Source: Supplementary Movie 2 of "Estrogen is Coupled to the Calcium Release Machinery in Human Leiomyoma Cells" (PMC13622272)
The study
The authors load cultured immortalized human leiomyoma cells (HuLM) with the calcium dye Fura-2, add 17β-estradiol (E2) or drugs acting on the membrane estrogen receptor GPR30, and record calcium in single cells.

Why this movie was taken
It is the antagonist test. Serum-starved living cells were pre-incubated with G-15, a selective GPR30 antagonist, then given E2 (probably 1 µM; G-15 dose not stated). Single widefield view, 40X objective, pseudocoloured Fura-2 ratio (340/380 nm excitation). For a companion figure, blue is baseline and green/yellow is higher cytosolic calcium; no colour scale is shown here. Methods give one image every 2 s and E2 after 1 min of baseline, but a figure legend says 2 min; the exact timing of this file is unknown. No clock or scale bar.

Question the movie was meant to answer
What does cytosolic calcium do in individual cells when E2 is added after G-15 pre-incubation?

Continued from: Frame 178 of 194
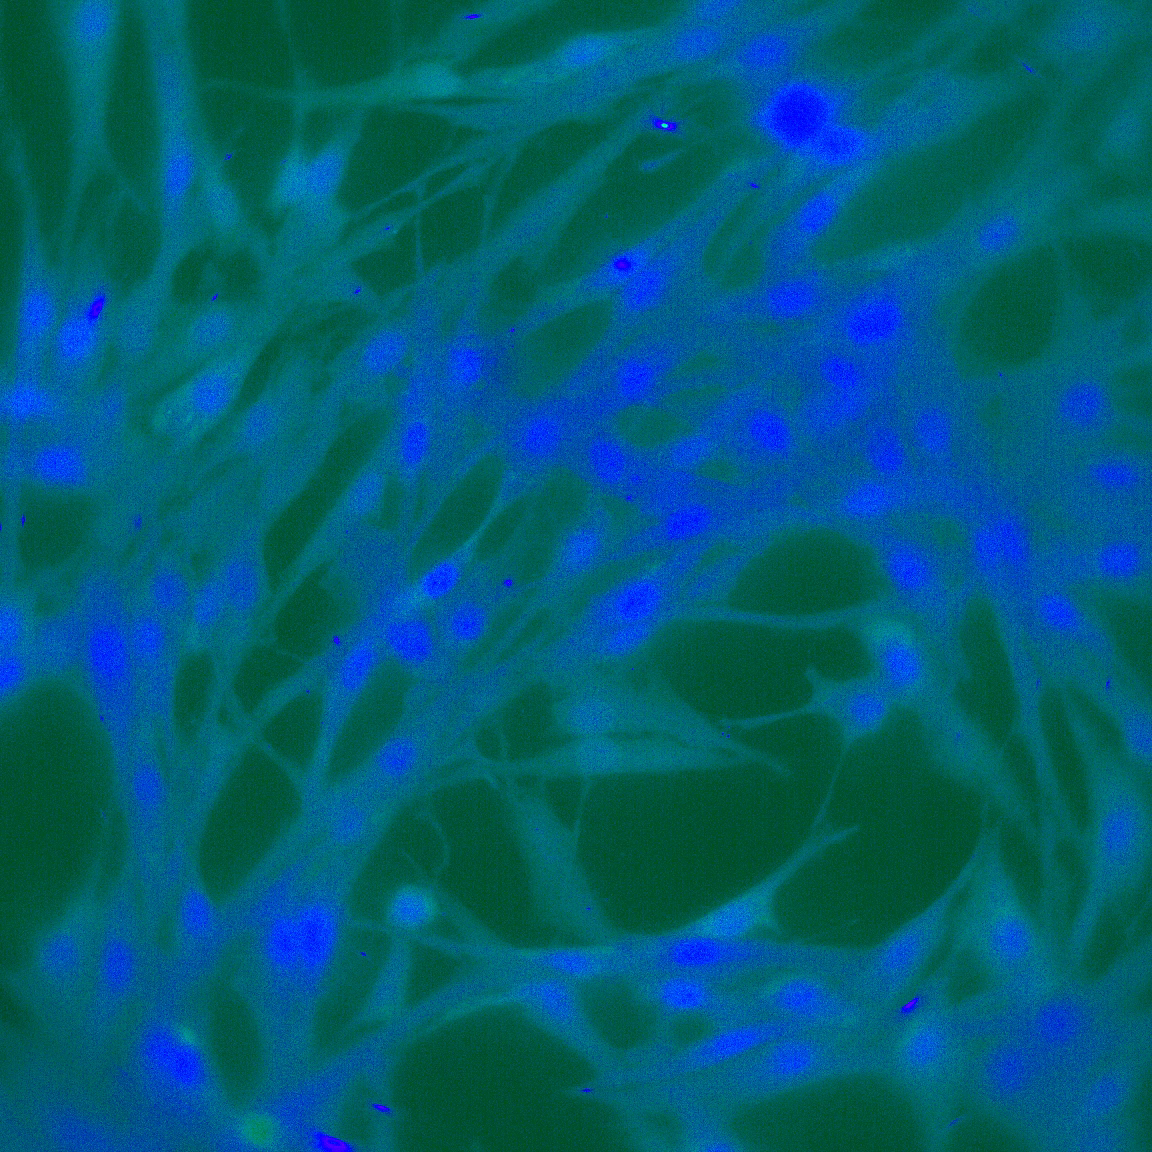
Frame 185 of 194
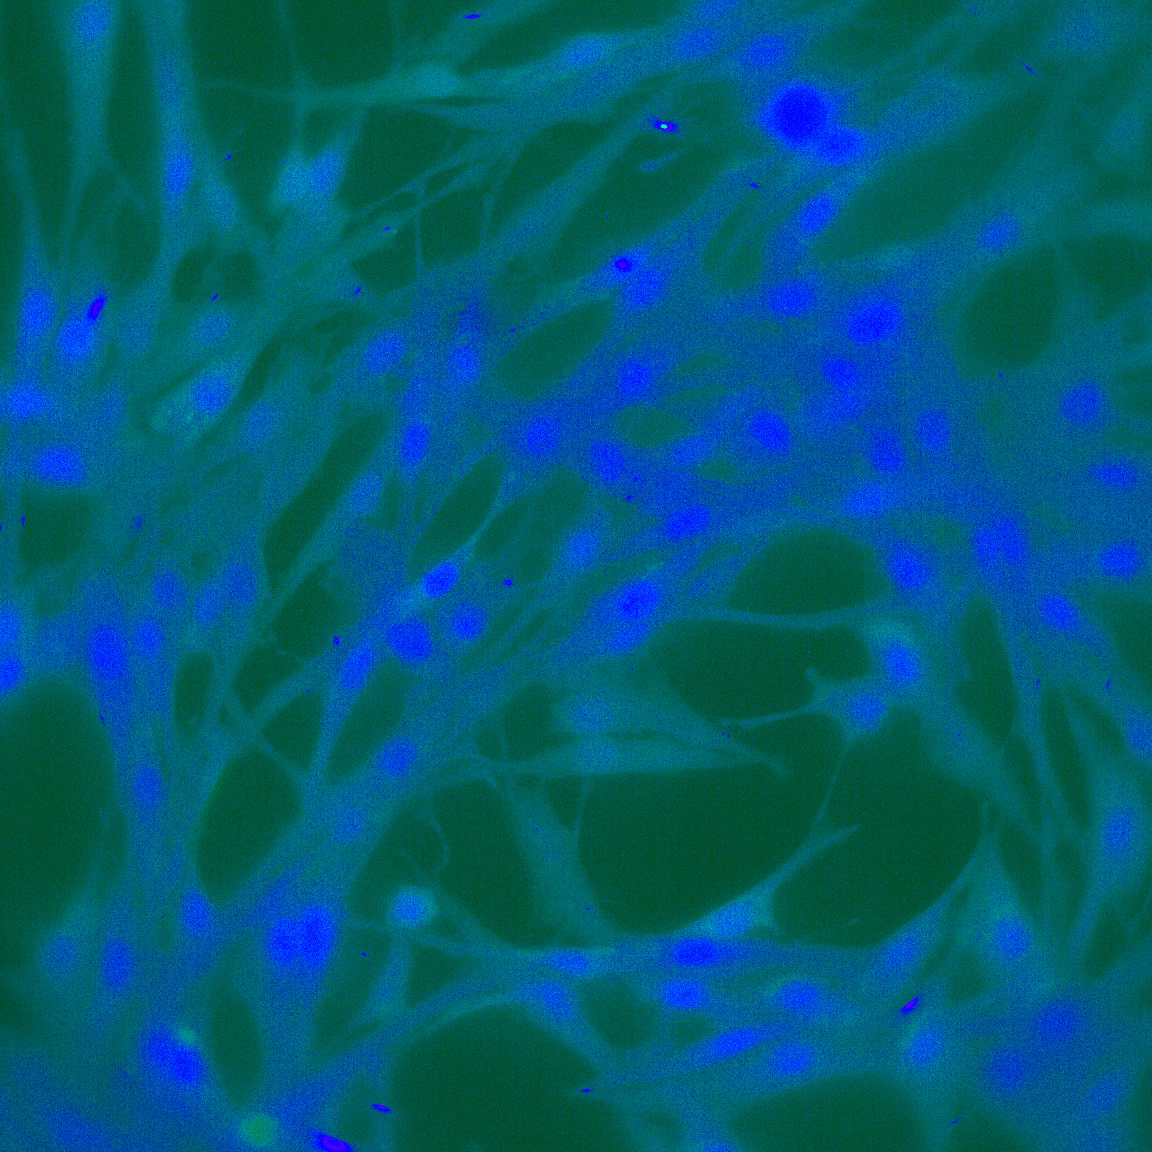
The fibroid cells stay at rest after the disturbance, and no shared response develops. Seven frames later (about 14 s at the stated rate), the field-wide overshoot is gone, the ratio has returned to its level before frame 175, and most nuclei keep their low patches. The lower-right cell's earlier pulse climbed within about 6 s and filled its nucleus, so a shared release triggered at frame 178 should be obvious by now.

One cell at the left edge of the dense sheet looks altered: its nuclear patch becomes less distinct while a mottled low-ratio smudge moves from beside the nucleus to just above it. Released calcium would raise the whole cell body, so this is probably out-of-focus material drifting over the cell. At the lower left, a narrow strip along one cell's edge, beside a gap, jumps in ratio at frame 184. Its signal dims and the nearby nucleus does not change, so this is doubtful as a calcium event. At about 368 s, the quiet still fits G-15 block.

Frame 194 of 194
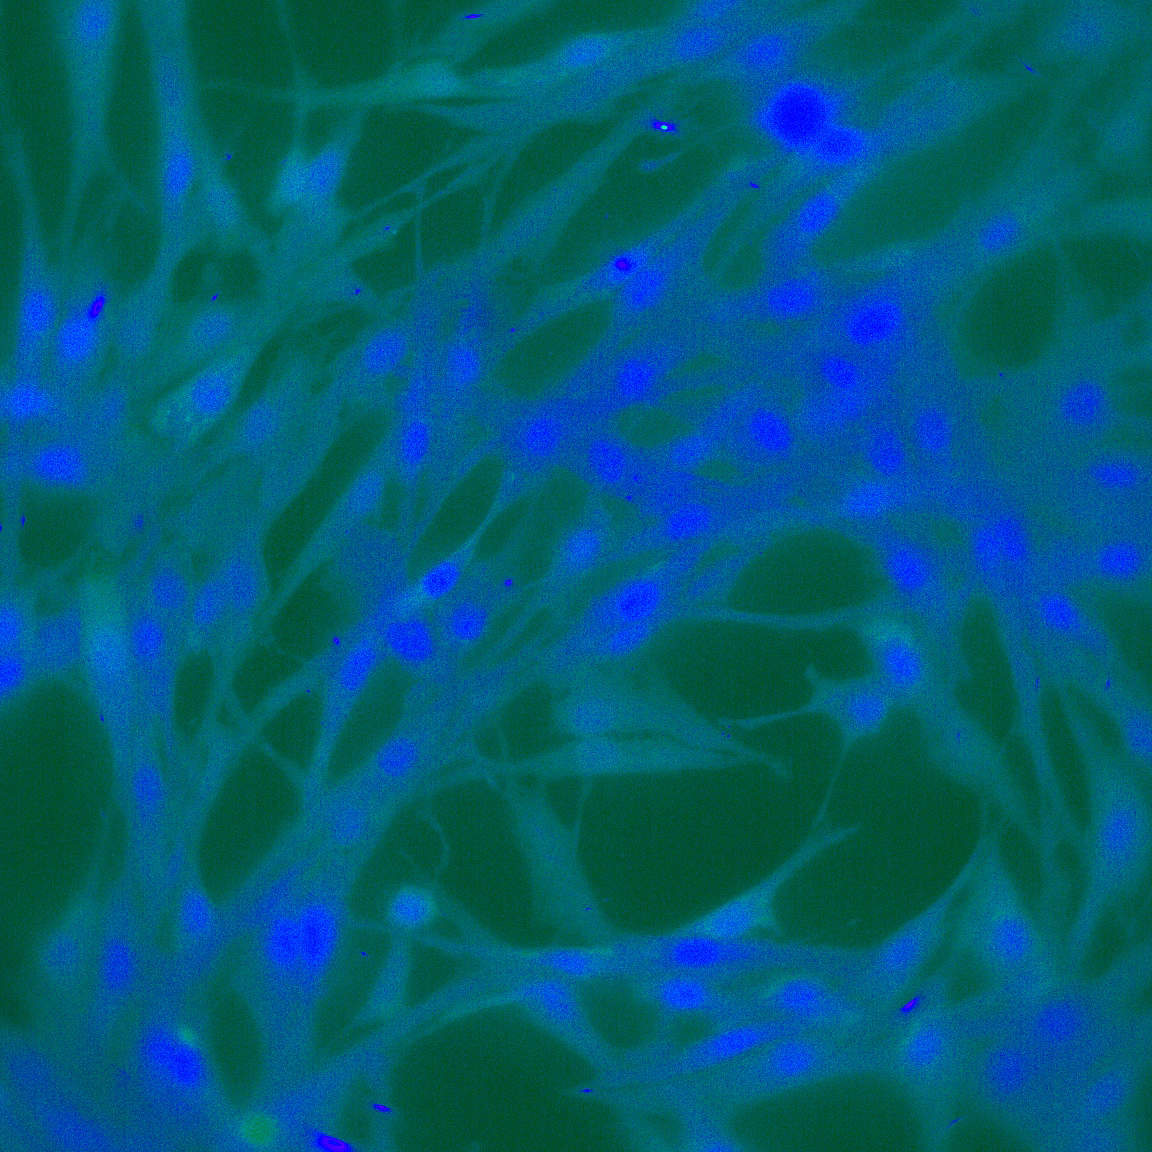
One fibroid cell at the left side of the field raises its cytosolic calcium just before the recording ends. It is the same cell that rose weakly around frame 66. Its ratio creeps up over several frames to frame 191, then climbs steeply from frame 192 to the last frame. At frame 193 the ratio is highest at the end of the cell above the nucleus; by frame 194 it has replaced the low patch over the nucleus, while the far end lags behind. A slow foot followed by a steep climb suggests regenerative release: calcium leaking from a few IP3 receptors sensitises others until they open together. Calcium entry could contribute. Adjacent nuclei stay low, so the signal has not visibly crossed to other cells.

At about 386 s, this comes roughly 5 min after the probable addition at 60 s, but only about 30 s after the second disturbance. A delayed reaction to that disturbance, incomplete G-15 block and spontaneous activity are all possible. In cultured human bladder interstitial cells, flow changes and rest both produce unsynchronised transients [PMC7432121]. The rise also shows that this cell has mobilisable calcium and working dye, so the quiet is not simply lost reporting. The movie ends before recovery, leaving pulse or plateau undecided.

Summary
Fibroid smooth muscle cells keep cytosolic calcium low by balancing leak against pumping into the endoplasmic reticulum and out of the cell. A signal can then release stored calcium within seconds, and estradiol can do this through GPR30, which G-15 should block here. Assuming 2 s per image, most visible cells rest for about 386 s, with a low, steady Fura-2 ratio.

Two cells make strong rises. One in the crowded lower-right corner starts mildly raised, drifts down, then climbs within about 6 s at frames 32 to 35 (62 to 68 s), falls to half by about frame 42 (82 s) and is at rest by about frame 66 (130 s), as expected when release stops and pumps clear the calcium. Another, at the left side, climbs steeply over frames 192 to 194, too late to see recovery. A few cells make small, slow, unsynchronised rises, most clearly an elongated cell along the lower edge (frames 46 to 140, peak near 75), the left-side cell (peak near frame 66) and a slender cell on a gap rim (peak near frame 50). None visibly recruits its neighbours.

The whole field, cell-free gaps included, is disturbed twice: at frame 31 (60 s) and over frames 175 to 178 (348 to 354 s). These are probably manipulations of the bath, and the first fits estradiol addition on the 1 min schedule.

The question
After G-15 pre-incubation, most cells show no calcium rise when estradiol should have been added. There is no shared spike, plateau or spreading wave. The paper's companion movie (Supplement 1), probably estradiol without antagonist, is very different: nearly all the cell area rises together within one frame and takes minutes to settle. Here the typical cell's ratio hardly moves. The exceptions are the strong pulse that begins one frame after the first disturbance, the few slow rises, and the late riser about 30 s after the second.

This supports suppression of the estradiol response by G-15, as reported for GPR30 store release in human neuroblastoma cells [PMC6928052], but does not prove it. The addition is not marked, the fields differ, and the companion's treatment is inferred. If the second disturbance was the estradiol, only about 30 s of response was recorded. A few responders could mean incomplete block, flow effects or spontaneous activity. G-15 with vehicle, and a final ionophore or ATP pulse in the same cells, would help.

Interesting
First, calcium rises stay within single cells despite crowding. Gap-junction coupling may be weak, or each release too small to recruit neighbours. I am fairly sure of the confinement, but not of its cause. Uncaging IP3 in one cell, with and without a gap-junction blocker, plus a dye-transfer assay would test it.

Second, small higher-ratio patches beside some nuclei persist throughout. They could be dye held in organelles, a lasting local calcium difference, or autofluorescence. Persistence is clear; dye in organelles is my leading guess. Unloaded cells, organelle markers, and digitonin to release cytosolic dye would separate these.

Third, the cells use two time courses: a burst that climbs in about 6 s, and slow rises of a quarter to a third its size that take 30 to 50 s to build, one lasting about 3 min. The left-side cell shows both. The slow form may be store-operated or other calcium entry, the fast form regenerative release through IP3 receptors. I am fairly sure of the time courses, but their sources are guesses. Calcium-free medium, a store-operated channel blocker and an IP3-receptor inhibitor would separate them, and vehicle added at the same moments would show whether flow sets either off.

